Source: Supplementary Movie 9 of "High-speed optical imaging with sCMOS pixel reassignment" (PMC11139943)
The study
The authors build sHAPR, in which a fibre bundle rearranges a 20 × 40 pixel microscope image into a thin strip, so that an sCMOS camera can record at its fastest row-readout rate. They test it on flowing cells, cardiomyocytes and neurons.

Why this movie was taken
Cultured rat hippocampal neurons (21–28 days in vitro), loaded with the calcium dye Fluo-4 (brighter when calcium rises), were stimulated by an electric field probe (30 V, 300 ms pulses). Three sequences follow one another: (1) raw widefield fluorescence at 100 Hz, one stimulation; (2) a before/after contrast map, down-sampled to make a mask that removes background; (3) sHAPR data recorded at 25,600 frames per second, at least ten stimulations averaged, each pixel fitted to a sigmoid. Sequence 3 is masked, coarse-pixelled, played at 0.004× with a clock in ms; colour is normalized F/F0, from black (0) through red, green, blue, cyan, magenta and yellow to white (1). The objective (40× or 100×) for this cell is not stated.

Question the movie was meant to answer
When and where does the calcium signal change across the neuron after stimulation?

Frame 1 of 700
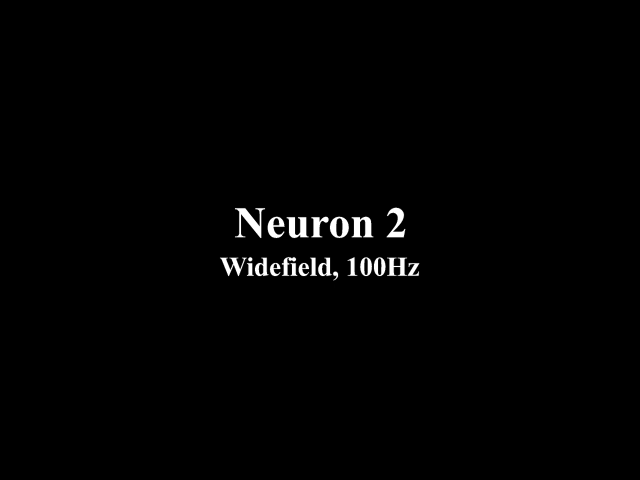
The system is a mature rat hippocampal neuron, three to four weeks in culture, an age by which such cells usually have branched dendrites, an axon and working synapses. At rest, pumps and exchangers hold cytosolic calcium near 100 nM, roughly ten-thousandfold below the level outside. When a field pulse depolarizes the membrane, voltage-gated sodium channels can fire an action potential, and the depolarization opens voltage-gated calcium channels in soma and dendrites. Calcium then enters within milliseconds, and may be amplified by NMDA receptors or release from the endoplasmic reticulum. Fluo-4 binds the incoming calcium and brightens, so it reports calcium rather than voltage, slightly delayed by its own binding and by diffusion from the membrane inward.

The experiment asks whether calcium rises everywhere together or earlier in some compartments. Thin neurites, with more membrane per volume, might be expected to rise faster than the soma. A 300 ms pulse could also drive several spikes or hold the membrane depolarized.

The neuron's state cannot yet be judged: this is only the title card for the widefield sequence, whose 100 Hz sampling, 10 ms per frame, can show which parts respond but will blur a millisecond-scale onset.

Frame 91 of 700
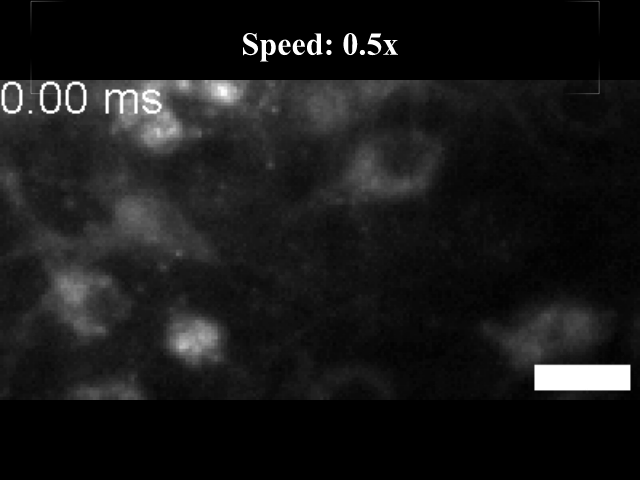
The culture is at its unstimulated baseline, with the clock at 0.00 ms, so no calcium response can be read yet. Several cells share the field, so the target neuron may also receive synaptic input from neighbours when the field pulse excites them together.

Most somata hold only a dim Fluo-4 signal, consistent with low resting calcium, and their neurites barely show because a thin process contains little dye. In some somata the cytoplasm forms a brighter rim around a darker centre, probably the nucleus; dye retained in perinuclear organelles could contribute, and that fraction may not follow cytosolic calcium.

A few compact, rounded cells are much brighter. They could be stressed or dying cells with raised calcium, or simply thicker or more heavily loaded ones, since a single-wavelength dye cannot separate these by resting brightness. The useful test is which cells brighten relative to this baseline after the pulse.

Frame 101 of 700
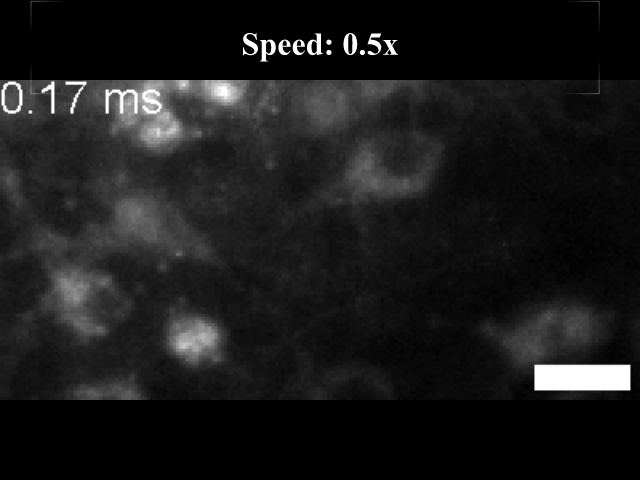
The neurons are still at rest. Apart from a few percent of illumination flicker shared by the whole field, their somata and processes hold the same Fluo-4 signal, and the bright rounded cells are also steady. At this sampling, calcium entry appears balanced by extrusion, with no spontaneous network burst, so the interval gives a usable baseline for F/F0.

The process leaving the ring-shaped soma keeps the same contrast against its surroundings throughout, so no neurite is seen admitting calcium ahead of the soma. A signal confined to a single spine or bouton would be too small to find here.

The clock's unit matters: 0.17 ms is shorter than one 10 ms exposure at 100 Hz, and at half speed this stretch would last about 0.17 s, so the clock counts seconds, as the same study's companion recordings label it. The calm therefore lasts about 170 ms, long enough for many spikes, and the pulse has probably not begun or only just has.

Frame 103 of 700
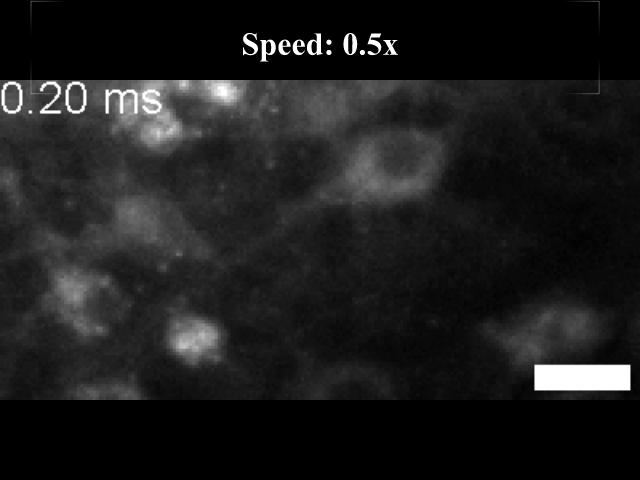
The ring-shaped neuron is now responding: calcium is rising throughout its soma and in the processes leaving it. Its soma signal is up by about 45%, and the long process, probably a dendrite, is up by about 30% and can be followed much farther from the cell body. It is not responding alone. A second ring-like soma, cut off by the edge of the field, brightens by about a quarter, and fine strands between the cells strengthen too, so the pulse has excited several cells or their neurites together.

Probably the pulse depolarized these cells and opened voltage-gated calcium channels in soma and dendrites. With the clock in seconds, the rise took about 30 ms or less, too coarse to rank dendrite and soma or to separate one spike from several. The darker centre of the soma, probably the nucleus, gains proportionally as much as the rim. That could be calcium already reaching the nucleus, but widefield blur from cytoplasm above and below it could explain much of it this early.

The compact bright cells hardly change. They may be unexcited, unhealthy or already near dye saturation, so their high resting signal does not mark them as the most active cells.

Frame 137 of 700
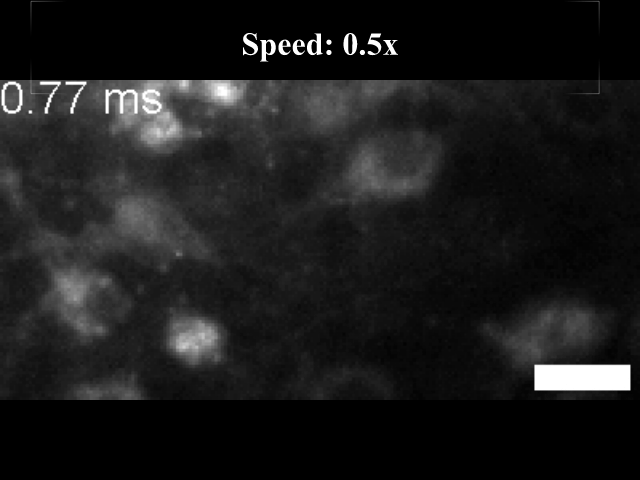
The ring-shaped neuron is clearing calcium from its cytoplasm and neurites together, while the centre of its soma, probably the nucleus, holds on to it. The cytoplasmic rim and the long process each lose half of their rise within about 0.1 s and some 85 to 90% by 0.77 s. The round central region does not fall at first: it creeps up until about 0.37 s, when the rim has already lost two thirds of its rise, and at 0.77 s still keeps about two thirds of its own peak. Bleaching cannot explain the losses, because the compact bright cells hold steady.

Pumps and exchangers in the outer membrane and endoplasmic reticulum can empty the cytoplasm and thin neurites quickly, whereas calcium inside a nucleus has to diffuse out first. In cultured hippocampal neurons nuclear calcium rises later than cytoplasmic calcium [PMC9795003], although the nuclear envelope itself does not measurably slow it [PMC1950097], so distance and nuclear buffering, including by the dye, are likelier causes. A lasting nuclear signal matters because nuclear calcium controls activity-dependent genes [PMC2718706].

If the pulse began near the rise, the cytoplasm started clearing while the 300 ms field was still on, which would suggest brief entry from one or a few early spikes, but pulse timing is not shown. The second soma at the field's edge recovers too. The wedge-shaped cell's tip brightened and faded in step with the long process running beside it, so it gives no clear response of its own.

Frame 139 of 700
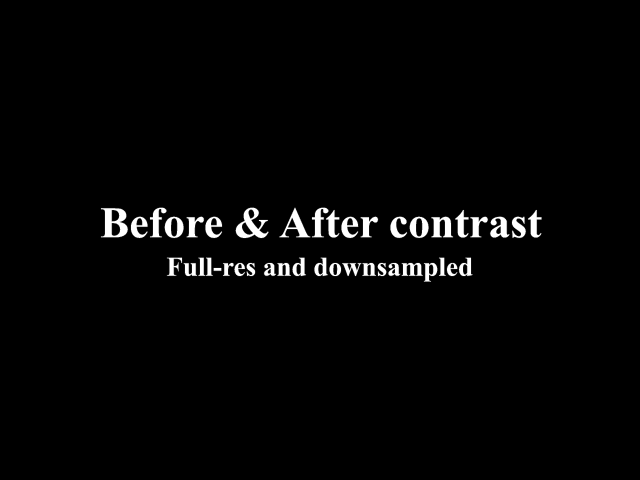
No new physiology is visible here, because the widefield sequence has ended and this card introduces the before/after contrast map. The ring-shaped neuron was last seen with its cytoplasmic rim and processes nearly back to resting signal and its probable nucleus still raised, so the recording ends before the nuclear region has cleared.

The map should separate cells that admitted calcium from cells that were simply bright. The steady compact cells should largely cancel out, while the ring-shaped soma, its processes and the second soma at the field's edge should remain. What it shows will depend on when 'after' was taken: soon after the pulse the whole cell would stand out, whereas late on only the centre of the soma would.

The map will show where calcium changed but not in what order. A subtraction would favour the thick, dye-rich soma, whereas a ratio would better reveal thin neurites. Down-sampling will probably dilute the thinnest neurites with dark surroundings, so their absence from the mask would not mean they stayed silent.

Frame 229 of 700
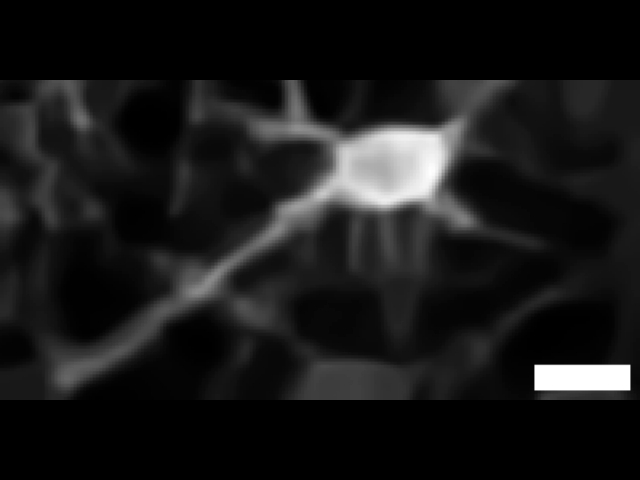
The strongest calcium response belongs to one neuron, and it reaches well beyond the soma and the single process followed earlier. In the contrast map, several tapering, probably dendritic processes leave the strongly responding soma. One is long, and another branches close to the cell body. This fits depolarization opening calcium channels across soma and dendrites, although back-propagating spikes, direct field effects and synaptic input could all contribute. The second soma, cut off by the field's edge, appears as a broad, weaker patch, so at least one neighbour admitted calcium too.

Within the main soma, the outer cytoplasm changed somewhat more than the centre. Since the rim cleared within a few tenths of a second while the centre stayed raised, the 'after' image must date from soon after the pulse. Calcium entering at the membrane and reaching the nucleus with a delay would then explain the weaker centre, as would uneven dye or cell thickness.

The compact cells leave no comparable peaks, which supports steady brightness rather than activity. Faint strands in the surrounding network match the small neurite rises seen in the raw sequence. The processes look weaker than the soma, but that may reflect less dye and volume rather than smaller calcium rises, and the map carries no order of onset.

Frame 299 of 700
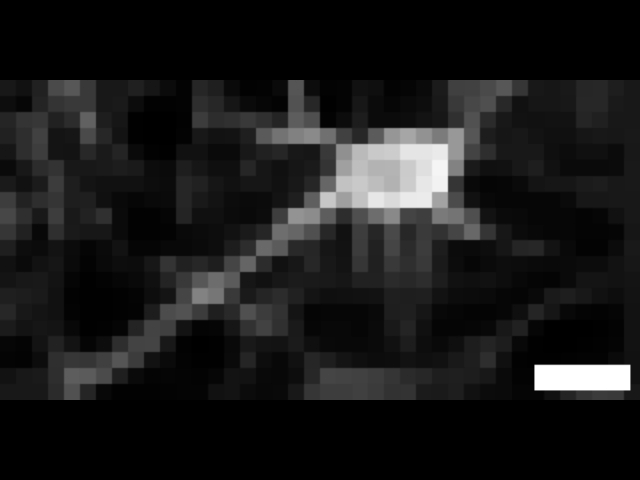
The neuron shows no new activity here. The same before/after calcium map has been reduced to a coarse grid, which sets the compartments whose calcium onset can be compared. The soma still spans many pixels, with its centre weaker than its rim, so outer cytoplasm and the probable nuclear region may be timed separately. The long process, probably a dendrite, survives as a nearly continuous track, with a stronger patch partway along that could be a branch point, a swelling or a crossing neurite. The second soma at the field's edge survives as a broad, weak patch, so a neighbour may be timed beside the main cell.

As predicted, the thinnest neurites suffer most: the far stretch of the process opposite breaks up, and the fine strands beside the soma fade into their surroundings. An axon could easily be lost this way.

The long track is the useful test. In other neurons, spikes cross such distances in about a millisecond or less, whereas calcium diffusion is far slower, so near-simultaneous onsets along it would favour electrical spread or direct field depolarization.

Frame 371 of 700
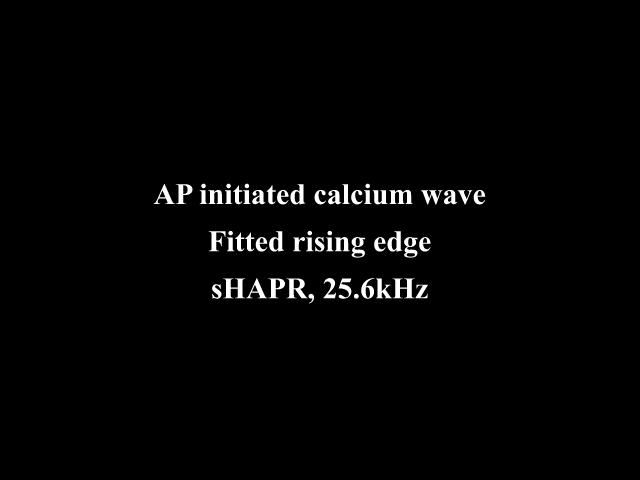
The neuron shows no new activity here, because this card only opens the high-speed sequence, which will follow the rising phase of its calcium signal. At 25.6 kHz each sample lasts about 39 µs, far shorter than a spike, so calcium entry and Fluo-4's own binding, rather than the camera, should now limit the timing.

The card calls the event an action-potential-initiated calcium wave. That is the authors' interpretation, since voltage is not recorded and the 300 ms field could also depolarize the membrane directly. An apparent wave need not be calcium travelling through cytoplasm: a spreading spike could open channels in sequence, or thin neurites could simply fill faster than the thick soma.

The sigmoid fit describes only a smooth rise, so it cannot show the clearance seen earlier, and separate spikes would merge. Averaging also assumes the neuron responds alike each time; variable spike timing would broaden the apparent rise.

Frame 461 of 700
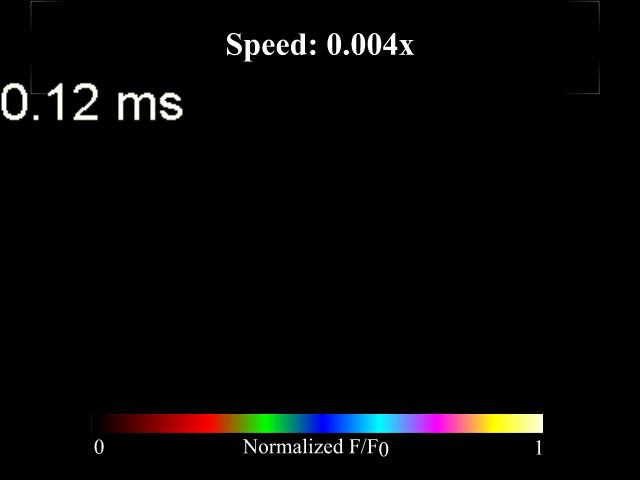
The neuron is still at its pre-response baseline: at 0.12 ms, about three high-speed samples into the sequence, neither the soma nor any process shows a detectable rise in Fluo-4 signal. Zero on this scale means no fitted increase yet, not absence of calcium, and very small early rises would also look black.

A silent start is expected if calcium entry must wait for the membrane to charge, sodium channels to fire a spike and calcium channels to open. In other neurons much of the calcium current flows as the spike repolarizes, and the dye then adds its own binding delay. That latency cannot be measured here, because the clock's zero is not tied to pulse onset.

No compartment has a visible head start, so the order is still open. If each pixel is scaled to its own maximum, the coming sequence will compare timing rather than how much calcium each compartment admits.

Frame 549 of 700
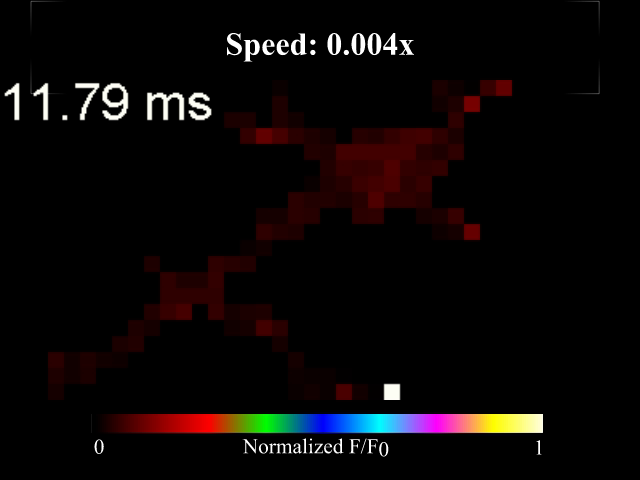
The neuron has begun to admit calcium, and in the fitted curves its soma leads its long process. Somatic core pixels lift off between 4 and 6 ms but reach only about 2% of their fitted rise by 8 ms. The stronger patch along the long track reaches 2% roughly 1.5 to 2 ms later, yet trails by less than 1 ms at the 5% level. By 11.8 ms nearly the whole arbor is at the foot of its rise, mostly near a twentieth of full scale.

Cytoplasmic diffusion would cover only about a micrometre in such a lag, so voltage-driven channel opening along the membrane is more likely. A lag that shrinks as the threshold rises also suggests a different fitted slope: a slowly rising sigmoid has a long early foot, so this lead need not mean that the soma was excited first.

Isolated pixels at the ends of short processes run ahead of their bases, so this is not a simple outward wave. Thin neurites may fill faster, but weak signals also fit poorly: the lone pixel jumping straight to maximum is probably a fit failure. The somatic centre is even slightly ahead of its edge, the opposite of late nuclear entry, though the same shallow foot and widefield blur could produce that. The slowest group lies over the second soma at the field's edge, mostly near 2%.

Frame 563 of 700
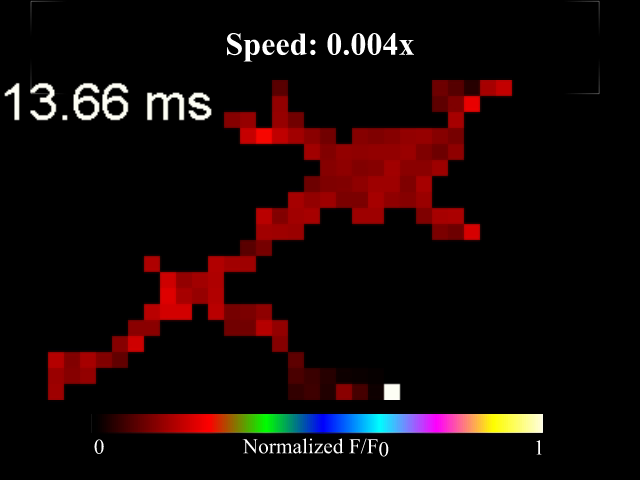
Calcium is now climbing throughout the neuron, and parts of the long process have overtaken the soma. In under 2 ms the soma's normalized signal roughly doubles, from about 0.08 to 0.15, while the probable branch point, or neurite crossing, rises more steeply to about 0.19 and the far stretch beyond it draws level with the soma. Lead therefore depends on the threshold chosen: the soma starts earlier, but these neurites approach their own maxima faster, as their larger membrane area per volume would predict. Normalization hides which admits more calcium.

Two pixels of the track between soma and branch point lag both, so calcium is not simply spreading outward from the soma; membrane depolarization opening channels locally remains likelier.

The side branch ends on the patch where widefield shows the second, ring-like soma, and this patch is the clear laggard at about 0.05. It is probably a neighbouring cell responding later rather than the far end of this neuron's dendrite. The branch itself could then belong to either cell. The smooth acceleration is partly imposed by the sigmoid.

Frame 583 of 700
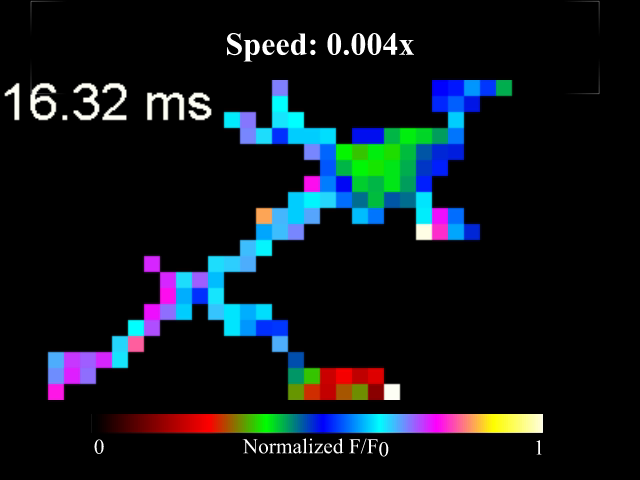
The neuron is now in the steep phase of its calcium rise, and its thin processes have pulled clearly ahead of the soma. The long process passes half of its fitted rise at roughly 15.4 to 15.7 ms, while the somatic core is still near 0.4 at 16.3 ms. Calcium entering through a similar membrane area fills a thin dendrite faster than a bulky cell body, which probably explains much of this gap; differences in channel density or buffering could add to it.

The somatic edge now leads the centre, having reached about 0.5, although the centre had the earlier foot. This fits entry at the surface with slower equilibration inward. The slow core spans both the probable nucleus and the thick cytoplasm beside it, so bulk rather than the nucleus alone seems to set its pace. Dendrite bases overlapping the edge could contribute.

Along the long process, the far stretch leads the part near the soma by about 0.3 ms. This argues against calcium diffusing outward, though not against a fast spike or direct field depolarization. The second soma at the field's edge remains far behind, below 0.3, while the side branch leading to it is already near 0.6. A neurite ahead of its bulky cell body repeats the pattern of the main neuron.

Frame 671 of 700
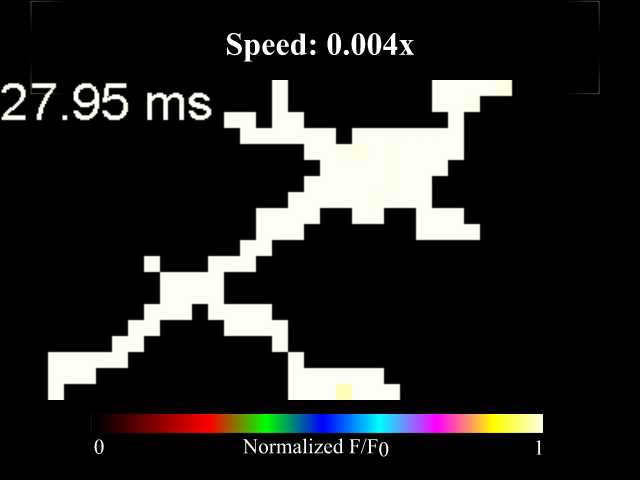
The neuron completes its fitted calcium rise, neurites first and cell body last. The long process reaches about 0.9 by 18 ms, when the somatic core is near 0.6; the core needs until about 22 ms to match it. From 10 to 90% the neurites take about 4.5 to 5 ms and the core about 9 ms, which extends the case for faster filling of thin processes. The somatic edge stays ahead of the centre, but a lag of a few milliseconds is too short for calcium to diffuse across a whole soma, so the thinner edge probably just fills faster.

The second soma at the field's edge climbs from below 0.3 to mostly above 0.9 in about 4 ms, overtaking the main soma. It passes half-rise near 17.5 ms, about 2 ms after the long process, then rises faster than the main soma's core. That fits a neighbour excited slightly later, directly or through synapses, though its stragglers are probably noisy fits.

By 28 ms nearly every pixel sits at its own maximum, matching the widefield rise of about 30 ms or less. This does not mean equal calcium everywhere, and the sigmoid imposes the plateau. In cortical dendrites a single spike gives a 10 to 90% dye rise of about 4.7 ms [PMC2034355], so the neurite rise here needs no more than one spike, although repeated spikes, sustained depolarization or timing jitter between averaged trials are not excluded.

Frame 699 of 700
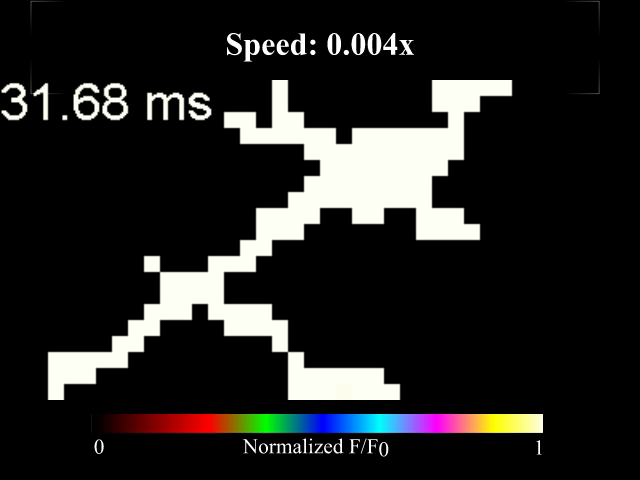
The neuron has finished its fitted calcium rise and shows no new response. The last somatic pixels, mostly in the cell body's interior, reach their maxima by about 30 ms. One pixel over the second soma at the field's edge is the last to fill, while its neighbours were already full, so it is probably a shallow fit to a weak signal rather than a slow compartment.

The uniform plateau does not show calcium entry and extrusion in balance, because a sigmoid cannot fall; the widefield sequence showed the process and outer cytoplasm losing half their rise within about 0.1 s, with only the probable nucleus staying raised.

Overall, the soma shows the earliest fitted rise, which may be only the long foot of a shallow curve; thin processes then climb faster, and the somatic core finishes late. That order fits rapid electrical spread or direct depolarization opening channels locally, with filling speed set partly by membrane area per volume. It does not fit calcium diffusing outward from the soma. Simultaneous voltage imaging, or sodium-channel block with tetrodotoxin, would test whether spikes are required.

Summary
A field pulse depolarizes the cultured neuron, probably opening voltage-gated calcium channels, and Fluo-4 reports the calcium that enters. In the widefield sequence, whose clock counts seconds, the cells rested until about 0.17 s. By about 0.20 s the ring-shaped soma, its processes, fine strands around it and a second soma at the field's edge had brightened. The cytoplasmic rim and the long process then lost half their rise within about 0.1 s and were nearly back to rest by 0.77 s, whereas the centre of the soma, probably the nucleus, crept up until about 0.37 s and still held about two thirds of its peak at the end. The contrast map showed several responding processes and the second soma.

In the averaged high-speed fits, the neuron was silent at 0.12 ms. The soma lifted off between 4 and 6 ms and the long process about 2 ms later, but the process drew level or ahead by 13.7 ms. It passed half-maximum near 15.5 ms and reached about 0.9 by 18 ms, a level the somatic core needed until about 22 ms to reach. Nearly every pixel was full by 28 ms. Larger membrane area per volume probably explains the faster filling of thin processes.

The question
The movie answers partly. Where is fairly clear: calcium rises in the soma, several processes and at least one neighbour (frames 103, 229 and 299). When is clear only as a fitted order: the soma shows the first detectable rise (frame 549), neurites overtake it (563 and 583), and the somatic core finishes late (671). Recovery runs the same way, with the centre of the soma last (137). The near-simultaneous rise fits electrical spread or direct depolarization, not calcium diffusing outward from the soma. The movie does not show a spike or a clear travelling wave. Pulse onset is unmarked, trials are averaged, each pixel appears scaled to its own maximum, and the sigmoid cannot show decay or separate spikes.

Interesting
First, the probable nucleus keeps its calcium after the cytoplasm has cleared. In hippocampal neurons nuclear calcium lags the cytoplasm [PMC9795003] and controls gene expression [PMC2718706], so one brief pulse may leave a longer signal where genes are read. I am confident of the lasting central signal, less so of its being wholly nuclear, because widefield blurs depth. Confocal imaging with a nuclear stain would test it.

Second, the late patch at the end of the side branch lies over a second ring-like soma that brightens in widefield (frames 103 and 299). It passes half-rise about 2 ms after the long process. It is very probably a neighbour's response, direct or synaptic. Filling single cells with dye and blocking glutamate receptors would show which.

Third, the neurites' 10 to 90% rise of about 4.5 to 5 ms matches what a single spike gives in cortical dendrites [PMC2034355], so one spike could suffice despite the 300 ms pulse. The soma's early start, by contrast, may be only the foot of a shallow sigmoid. Unfitted single-trial traces with voltage imaging would decide both.

